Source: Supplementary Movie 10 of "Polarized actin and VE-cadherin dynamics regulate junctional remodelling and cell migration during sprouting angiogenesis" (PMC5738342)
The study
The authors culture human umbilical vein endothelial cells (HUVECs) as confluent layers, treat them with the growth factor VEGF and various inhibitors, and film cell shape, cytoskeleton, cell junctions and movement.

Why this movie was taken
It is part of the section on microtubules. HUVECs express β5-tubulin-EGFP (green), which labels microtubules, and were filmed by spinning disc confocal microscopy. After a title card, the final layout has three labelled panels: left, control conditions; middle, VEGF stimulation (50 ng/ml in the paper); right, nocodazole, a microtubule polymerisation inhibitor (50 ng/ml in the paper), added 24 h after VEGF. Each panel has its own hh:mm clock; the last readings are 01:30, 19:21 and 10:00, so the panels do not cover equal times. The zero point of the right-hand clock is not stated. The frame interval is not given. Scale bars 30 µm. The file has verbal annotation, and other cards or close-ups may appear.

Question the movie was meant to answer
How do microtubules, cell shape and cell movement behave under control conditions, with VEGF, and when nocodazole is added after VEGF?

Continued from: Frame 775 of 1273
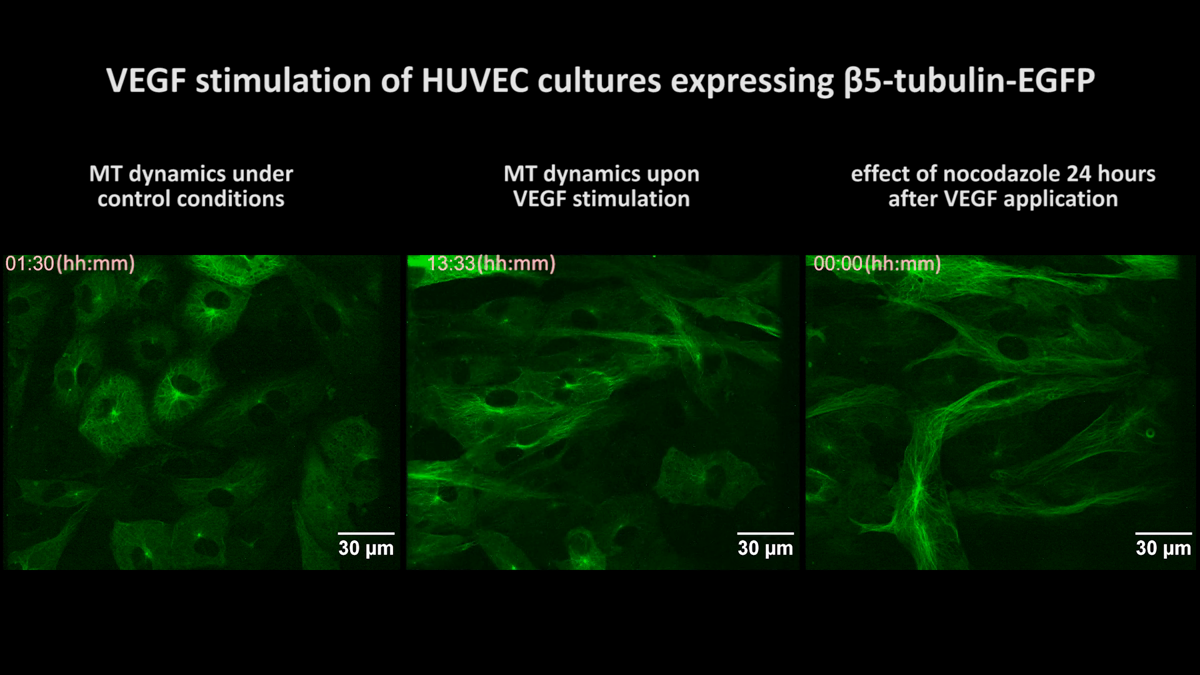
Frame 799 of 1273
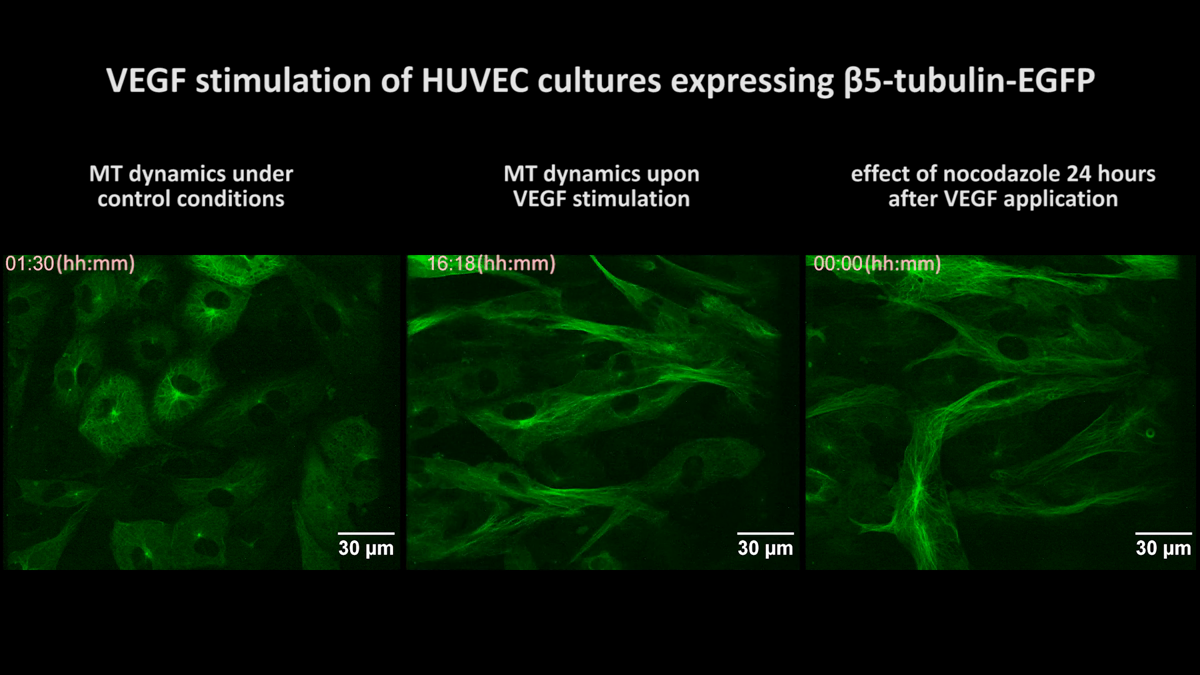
Sixteen hours into VEGF, cells that had resisted elongation now join in, and several travel quickly along the shared axis. The dim polygonal cell I described as staying broad was only late: it becomes triangular by 14:36, then by 14:57 stretches into a tapered shape with a long tail, though its nucleus shifts only about 10–15 µm. No dense bundle precedes this stretch, so actomyosin or pulling by neighbours could drive it; by 15:36 fine parallel microtubules line the tail, as if they align with an axis already set.

In contrast, the spindle entering from the side brings its nucleus forward roughly 40 µm between 14:36 and 16:18, its bundled microtubules running into a front that ends in separate prongs.

In the central group, the former left partner carries its lobed nucleus about 30 µm into the convergence. The oval-nucleus cell spreads broadly, then narrows as its microtubules realign toward its companions' front by 16:18, so its earlier opposite fan did not last. Their processes now converge and overlap, so bundles there cannot be assigned to single cells. This convergence fits guidance by neighbours on top of VEGF signalling. Nocodazole has not started.

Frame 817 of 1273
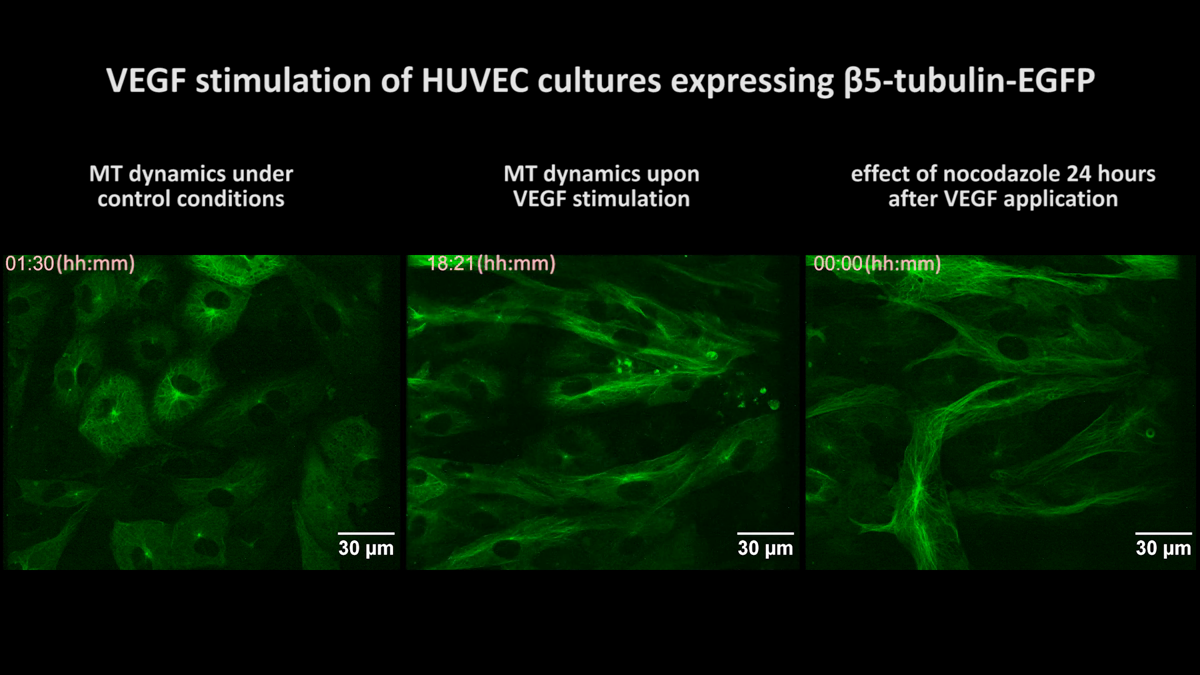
One cell at the crowded convergence probably dies while its neighbours keep migrating, and it is the former left partner. Its lobed nucleus is still visible at 17:00, having advanced only about 5 µm since 16:18. By 17:21 its body has collapsed and the process ahead is crumpled; by 17:42 a rounded, blebbing remnant sits beside the oval-nucleus cell and a clump lies where the process ended; by 18:21 both have become scattered, tubulin-rich beads. Loss of the cell body as well as the process fits apoptotic fragmentation better than tearing of a stretched process, though there is no death marker. VEGF normally promotes endothelial survival, so light damage, tubulin expression or mechanical strain are likelier causes. Nocodazole cannot be involved, as that recording has not started.

The oval-nucleus cell, once the pair's right-hand member, carries its nucleus forward about 35 µm, mostly before 17:21, then slows as the fragmentation begins, though that timing does not show cause. It keeps aligned microtubules pointing forward throughout. In the lower group, the main spindle's nucleus advances roughly 30 µm after 17:00 behind long parallel bundles, so collective alignment survives the loss of one member.

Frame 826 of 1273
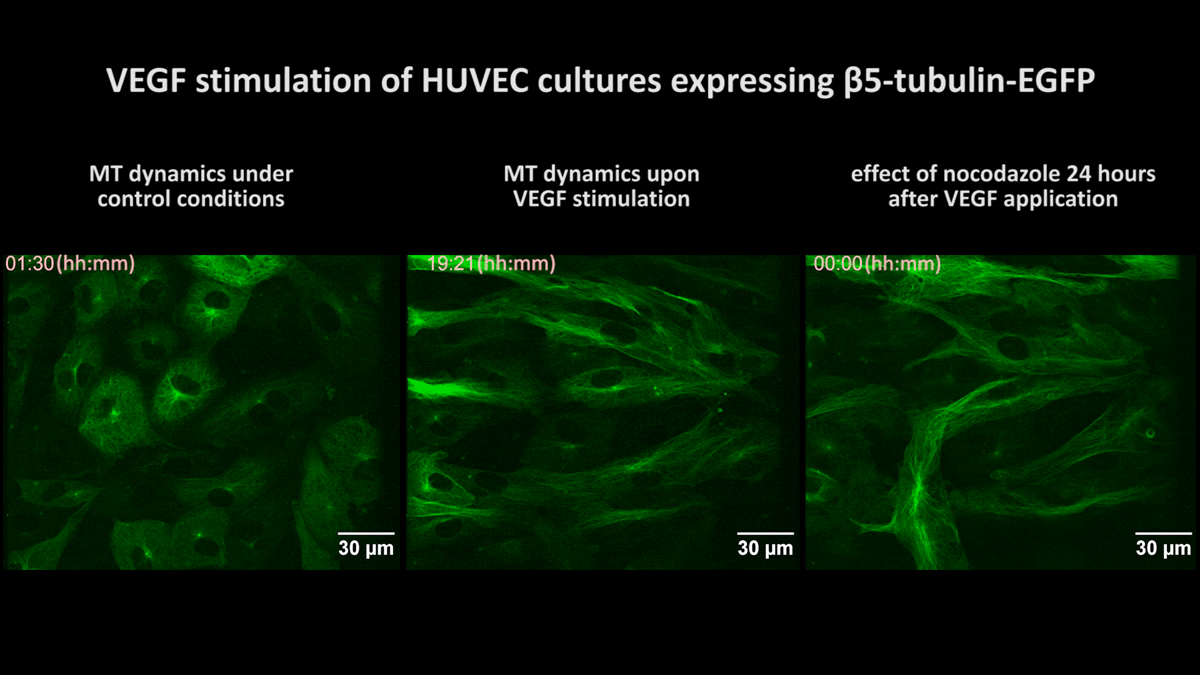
The layer stays elongated and moving to the end of the VEGF recording at 19:21, close to the loss of one cell. Most tubulin-rich beads vanish by 18:42, leaving only specks. Fragments were probably shed into the medium, moved out of focus or were engulfed by neighbours, whose processes already occupy the site. The oval-nucleus cell beside them carries its nucleus forward about 15 µm, while its tight bundle loosens into a finer forward mesh, so dense bundling is not needed at every moment of travel.

Above it, the crowded processes fan out, and a bright, heavily bundled process enters from the field's edge behind the group. In the lower group, a compact cell with a perinuclear mesh advances about 10 µm. Between the streams, a dim cell keeps its radial aster and barely moves, so response remains uneven even after 19 hours.

The VEGF-treated layer has thus sustained polarised shapes far beyond the 90-minute control, even though individual cells lost or reversed their axes, but only nocodazole, not yet started, can test whether microtubules are needed.

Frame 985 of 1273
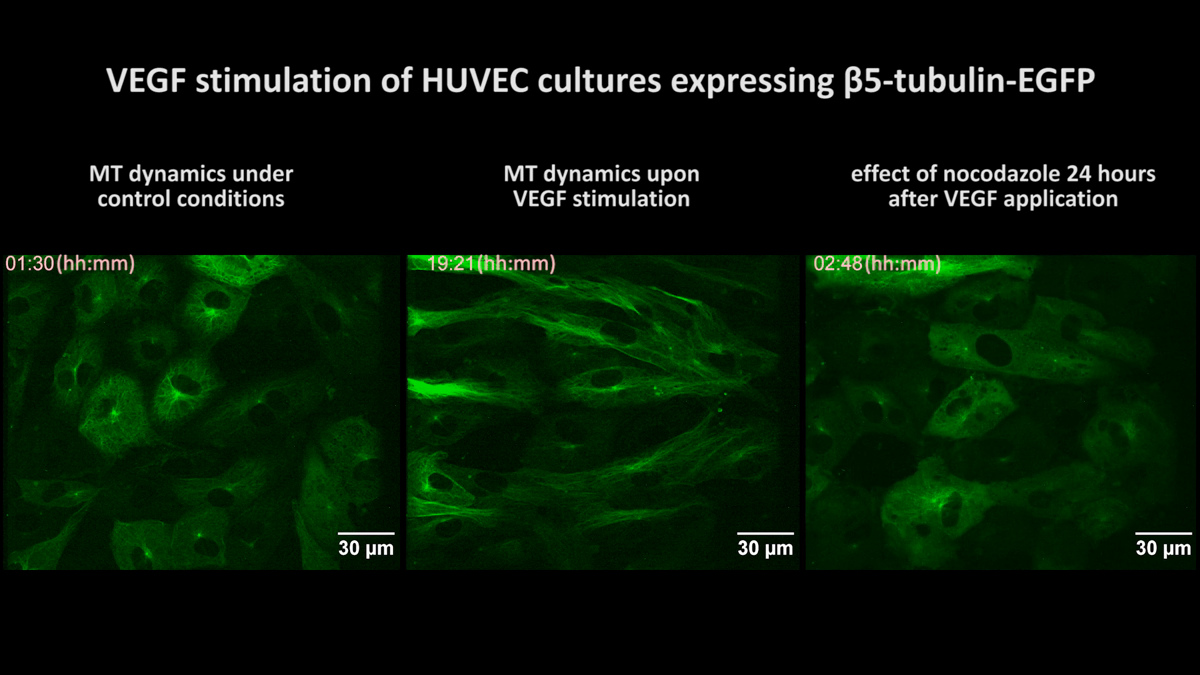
Nocodazole now takes effect: the elongated cells lose their microtubule bundles and then shorten into compact, polygonal shapes. The bundles remain intact at 00:12 but are largely gone by 00:48, leaving diffuse tubulin, as expected when growth is blocked and shrinking polymers are not replaced. Bright foci and a sparse mesh persist near some nuclei, probably centrosomes and drug-resistant polymer.

The bent cell's upper neighbour withdraws its long process and roughly halves its length by 02:48. The bent cell keeps a neck at 00:48 and draws it in by 02:09, so depolymerisation precedes much of the shortening. The large-nucleus cell above blunts its tips while its nucleus shifts only about 10 µm, without sustained travel.

This supports microtubules maintaining elongation. However, depolymerisation elsewhere releases GEF-H1 and activates RhoA, so increased contractility may pull cells in alongside lost support. Contractility could also explain the knobbly blebs on a lower cell at 00:48 and 02:09, though cell injury remains possible.

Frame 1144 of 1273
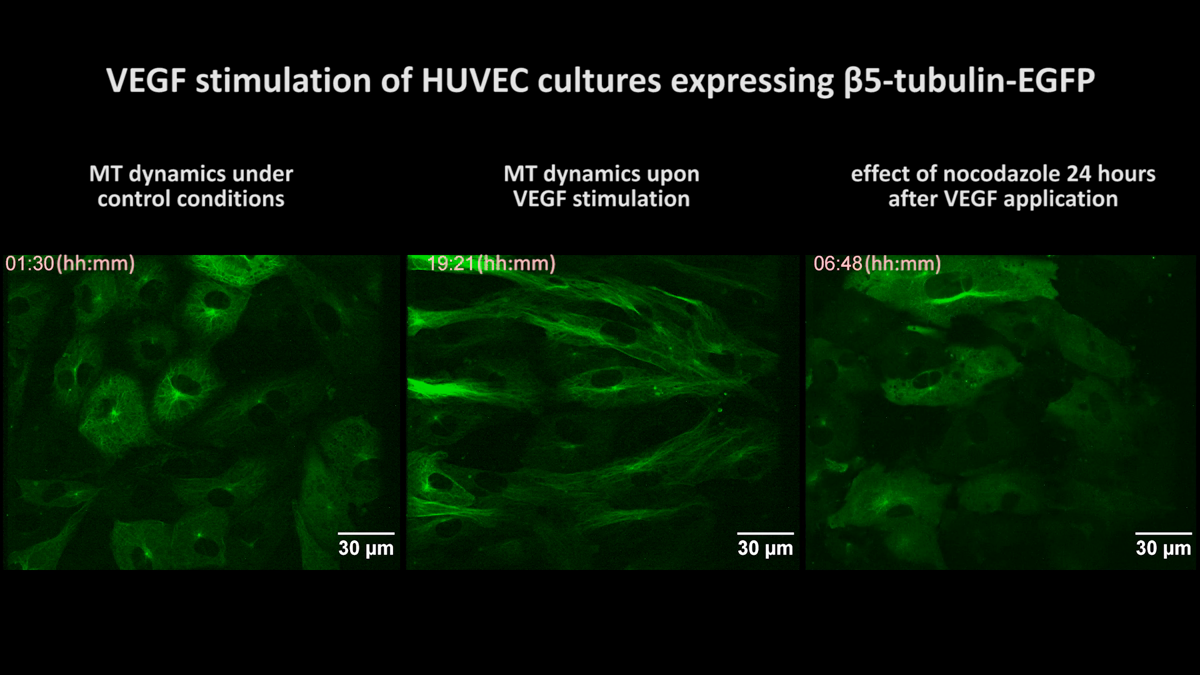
With nocodazole still present, the cells continue without long microtubule bundles and rebuild no sustained spindle shapes, yet they are not frozen. After 04:09 the large-nucleus cell abruptly contracts into a small oval with no visible nucleus (04:51). It does not stay round: by about 05:40 it has stretched into a bent finger about 30 µm long lying against a neighbour, and by 06:48 it is hard to tell apart. Mitotic entry could round a cell, but one stalled by a blocked spindle would be expected to stay round, so contractile rounding followed by amoeboid-like squeezing is likelier; injury is also possible.

The bent cell's upper neighbour, which had halved its length, lengthens again from about 45 to 75 µm by 06:48, first away from and then toward the rounded cell's former territory. Freed space and actin could drive this, so long bundles are not required for every elongation. Several nuclei shift 15–30 µm in the same direction, leaving either residual crawling or stage drift.

Centrosome-like foci and perinuclear mesh persist, and the bright upper cell retains a thick bundle, probably stabilised polymer. Microtubule loss is therefore incomplete, and the evidence favours impaired maintenance of shape over complete arrest of movement.

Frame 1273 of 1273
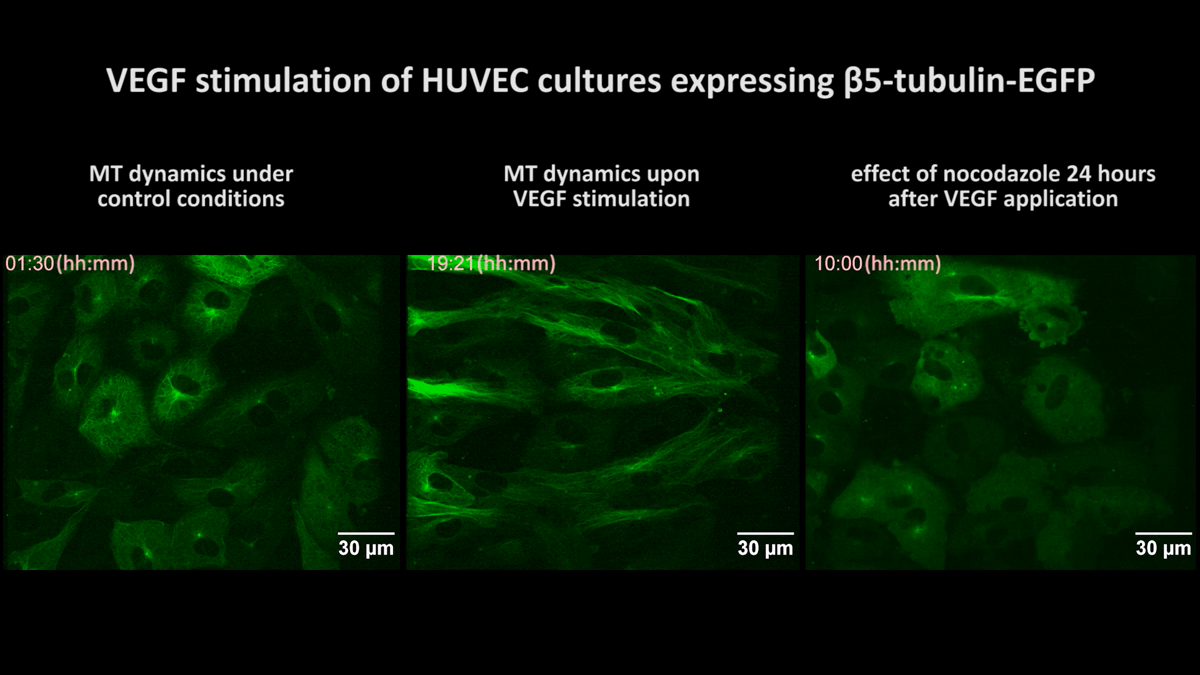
With nocodazole still present, the cells lose most of the elongation they had regained and end rounded or polygonal. Of two adjacent cells at the upper right, the outer, about 50 µm long, becomes scalloped by 07:33 and the inner follows by 07:51–08:03; by 08:21 they have drawn together into one mass about 30 µm across, with a knobbly rim that persists to 10:00. The bent cell's upper neighbour shortens from about 75 to 40 µm, so the lengthening I noted earlier was transient. Another cell draws in its corner and becomes a smooth oval, while the bent cell stays polygonal. RhoA-driven actomyosin contraction is a probable cause: in other human endothelial cells, microtubule-depolymerising agents cause blebbing through GEF-H1, Rho and ROCK (PMC7339229). Injury could still explain the ragged pair.

The upper cell's thick bundle shortens from about 45 to 30 µm, so resistant polymer probably erodes slowly, while bright foci persist below. Nuclei shift by a few to about 25 µm, some in opposite directions, so drift alone cannot explain their movement, and crawling or contraction must contribute.

Together the recordings support microtubules maintaining VEGF-induced elongation and probably directed migration. They do not show that microtubules initiate either, and no parallel VEGF-only recording covers these later hours.

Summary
Endothelial cells in a confluent layer balance actin-driven protrusion, junctional tension and contractility, while microtubules probably stabilise one favoured end. Without VEGF (00:00–01:30), cells remodelled their edges and some nuclei shifted 13–20 µm, but the compact cells stayed compact, with microtubules radiating from a centrosome-like focus. After VEGF, apparently in the same field, a cell spread within 18 minutes. By 00:42–01:09 its radial array was becoming a fan running into a long protrusion, and its nucleus followed from about 01:30. That cell stalled near 06:00 and had reversed by 08:42; its partner turned by 10:48. By 13:33 many cells were spindles sharing one axis, and the layer stayed elongated and moving to 19:21, although the partner collapsed and fragmented between 17:00 and 18:21.

In a different, already elongated field, nocodazole removed most bundles between 00:12 and 00:48. Cells then shortened by 02:09–02:48, one partly re-lengthened by 06:48, and by 10:00 most were rounded or polygonal. Lost mechanical support and transport, together with RhoA-driven contraction, could explain this; neither actin nor RhoA was imaged.

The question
The movie answers it partly. Control cells kept mostly radial microtubules and compact shapes while slowly rearranging (frame 238). With VEGF, cells aligned their microtubules, elongated and migrated, unevenly and reversibly (frames 556, 724, 751, 826). Nocodazole removed most bundles before much of the shortening, and cells ended compact (frames 985, 1273), which supports microtubules maintaining elongation. The effect on migration is less clear, because nuclei still shifted by up to about 30 µm and drift may contribute. Induction by microtubules is untested, since the drug came after elongation. The control lasted only 90 minutes, and no parallel VEGF-only or vehicle recording covers the nocodazole period. A separate phase-contrast movie of the study (Supplementary Movie 5) helps with duration: with VEGF, cells formed aligned streams by 27 h, while a PBS-treated layer stayed mostly polygonal.

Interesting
First, displacement did not need an aligned array: one cell's nucleus moved about 25 µm while it stayed broad and radial (00:18–02:45), and another extended a corner with its centrosome-like focus on the far side of the nucleus. Pulling by neighbours or non-centrosomal microtubules, which endothelial polarity needs more than the centrosome (PMC5898915), may suffice. I am fairly sure of the observation, less of the cause. Centrosome, Golgi and plus-end markers, with centrosome ablation, would test it.

Second, under constant VEGF the first polarised cell reversed after hours, and cells responding at different times converged on one axis. Neighbours may reset and pass on direction through junctional pulling. Confidence is moderate for reversal and alignment, low for mechanism. Filming VE-cadherin and traction forces, with mosaic VE-cadherin or VEGFR2 knockdown, would test this.

Third, under nocodazole one cell, the bent cell's upper neighbour, lengthened from about 45 to 75 µm by 06:48, then shrank to about 40 µm. Actin may start elongation that cannot be maintained without full microtubule arrays, though residual polymer could contribute. Confidence is low, from one cell. Imaging actin and RhoA activity, with ROCK inhibition and nocodazole washout, would help.

